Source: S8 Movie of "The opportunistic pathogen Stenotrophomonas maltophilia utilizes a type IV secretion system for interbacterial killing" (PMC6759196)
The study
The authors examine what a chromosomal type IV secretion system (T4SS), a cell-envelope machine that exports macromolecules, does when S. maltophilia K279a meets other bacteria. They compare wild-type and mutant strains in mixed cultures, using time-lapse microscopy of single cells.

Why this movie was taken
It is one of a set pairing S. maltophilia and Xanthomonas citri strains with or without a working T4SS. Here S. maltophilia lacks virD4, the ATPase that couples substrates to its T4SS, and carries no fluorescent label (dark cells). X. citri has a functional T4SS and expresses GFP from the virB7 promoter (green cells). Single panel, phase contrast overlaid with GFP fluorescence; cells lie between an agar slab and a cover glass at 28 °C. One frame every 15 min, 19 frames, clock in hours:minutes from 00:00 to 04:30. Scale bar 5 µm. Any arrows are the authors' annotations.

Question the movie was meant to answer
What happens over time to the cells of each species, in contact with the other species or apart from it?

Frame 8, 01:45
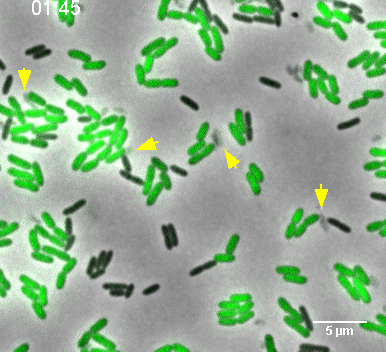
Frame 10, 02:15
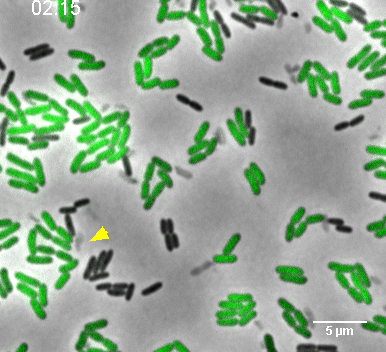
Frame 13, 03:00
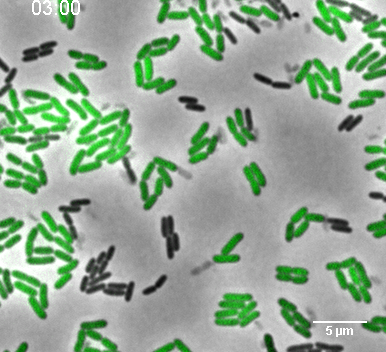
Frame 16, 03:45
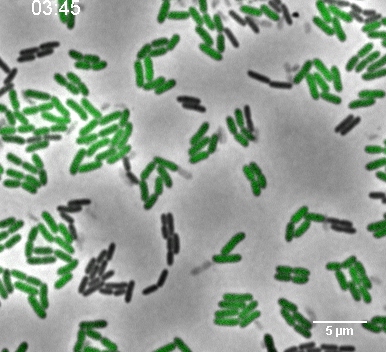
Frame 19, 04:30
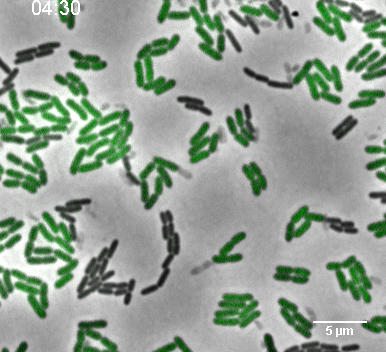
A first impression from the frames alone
Contact killing stops after about 02:45 although contacts persist and new ones form. Seen: many S. maltophilia neighbours lyse between 01:00 and 02:45, with no clear lysis afterwards. Some survivors elongate and divide against X. citri. The distal daughter below the left cluster swings onto a second X. citri group at about 03:15 and stays dense, and the upper-right chain, descended from an isolated cell, also reaches X. citri and survives. Inference: naive lineages surviving late contact point towards weaker attack by X. citri or a physiological change in all S. maltophilia, rather than only removal of susceptible cells. Chance and unproductive contact geometry remain possible because late new contacts are few.

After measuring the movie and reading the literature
Killing fades as the attacking bacteria stop growing
In this film X. citri bursts neighbouring S. maltophilia cells until about 2 h 45 min and then no more are seen to burst, and the same 15-minute step is when all four measured X. citri groups stop growing; whether one causes the other is untested.

X. citri uses a type IV secretion system to burst neighbouring S. maltophilia; here the target cannot shoot back. The first reader noticed that bursting stops at about 02:45 although the species still touch. In this one field that holds. All 18 arrows fall before 02:45. A detector finds 15 candidate losses in frames 7-12 and none in 13-18, though it misses some events in crowded clusters. Contact does not vanish: a rough proxy halves by 02:45, then recovers to 436 px. Of the four sites named, one offers a new contact that looks direct, a daughter cell reaching a second X. citri group at 03:15-03:30 and staying dense. At two others the ghost of an earlier victim lies at or beside the interface.

The reader missed that the attacker stops growing in the same step. Four of four X. citri groups fall from 0.25-0.29 to 0.01-0.03 per hour, while six of six isolated S. maltophilia regions slow but go on growing. The fight does not cause this: in S7, where neither species can kill, five of five X. citri groups also halt, earlier.

Does arrest silence the weapon? The decisive test, fresh targets on arrested attackers, cannot be made from these files. S6 helps: X. citri targets nearly stop growing, S. maltophilia attackers continue, and lysis goes on. So slow targets can still burst, at least in that pairing. S9 is mixed. A clear S. maltophilia lysis occurs at 04:00, but only 2 of 18 arrows fall from 02:45 on, about fivefold fewer per contact, although X. citri there does not arrest as a whole. Killing therefore fades even without general arrest, as expected if the susceptible, well-placed cells die first and corpses shield the rest, as known for another weapon.

I put attacker arrest at about 45% and early removal with corpse barriers at about 35%; both may act. The cause of arrest is untested. Oxygen may run down in a sealed chamber; nutrient shortage alone is a poorer reason for lost killing, since X. citri adapted to scarce medium still kills E. coli. GFP cannot show loss of the machine, because the T4SS-less control fades equally.

The paper pools lysis over 300 min, and Fig 2E stops at 02:00. I found no printed description of the coincidence in searches of titles and abstracts. The observation is real and its cause is probably ordinary: such 300 min scores may include hours when this attacker is arrested.

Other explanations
1. Early removal of susceptible or well-placed targets, a single wave of lysis, plus corpse barriers (about 35%; may combine with the first). For: the contact proxy is lowest at f12; S9 killing also falls fivefold per contact without general arrest; ghosts lie at or next to 2-3 of 4 named late interfaces. Against: the proxy recovers to 436 px with no detected event; 1 new late contact looks direct and survives.
2. S. maltophilia becomes more tolerant as it slows (about 12%). For: growth falls more than twofold in 6 of 6 regions. Against: it still grows and divides; near-arrested X. citri are still lysed in S6, but species and toxins differ, so this is weak.
3. Chance or slow lysis (about 7%). The first arrow is at 00:45 although contacts exist at 00:00, so a contact made at 03:15 might need longer than the 75 min left.
4. Fall in T4SS expression read from virB7-GFP: cannot be separated. In-cell GFP falls 151 to 54 here but 161 to 48 in the virB-deleted control S7.
5. Imaging artefact (about 1%): drift <=0.3 px, stable background, no repeated frames. Missed lysis in crowded clusters remains possible.

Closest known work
Nearest opened: PMC7286519 (passages). Same attacker and weapon: X. citri adapted to scarce medium still kills E. coli (23% lower or 39% higher efficiency), and low casamino acids raise VirB by about 60%; killing continues on a slow-growing pad. Differs: adapted slow growth, other target, no abrupt arrest. It speaks against nutrient shortage alone silencing the weapon.
PMC7274471 (opened, passages): corpse barriers make T6SS killing self-limiting. Same principle as rival 1; other weapon and species.
PMC3073907 (opened, passages): sealed pads lose oxygen and may affect aerobes. A possible cause of arrest; no competition.
PMC6759196 (source, passages, Fig 2, S3 Table): same movie, no time course.
Not opened: PMC7690452 (recipient susceptibility), PMC12370439 (T6SS killing persists under lethal antibiotic), PMC11482024 (motility and target switching), PMC7858629 (glucose protects E. coli).
What is left as new: in one field, the end of X-T4SS lysis falls in the same 15-min step as X. citri growth arrest. The searches covered titles and abstracts only.

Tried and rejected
First S. maltophilia growth regions were misplaced (several zeros) and redone. Whole-field species areas with a fixed threshold were unusable because fading GFP moved X. citri into the dark class. GFP as a read-out of T4SS level was rejected because S7 fades equally. The lysis detector was not used for S9: crowding and halos give many false candidates and it cannot tell which species died; S9 counts are the authors' yellow arrows. Automatic white-arrow counting failed, so late S6 arrows were read by eye. I first read S9 as killing continuing at full strength; its arrow counts (2 of 18 late) forced a lower probability. The contact proxy counts area, not cells, and may include dim X. citri.

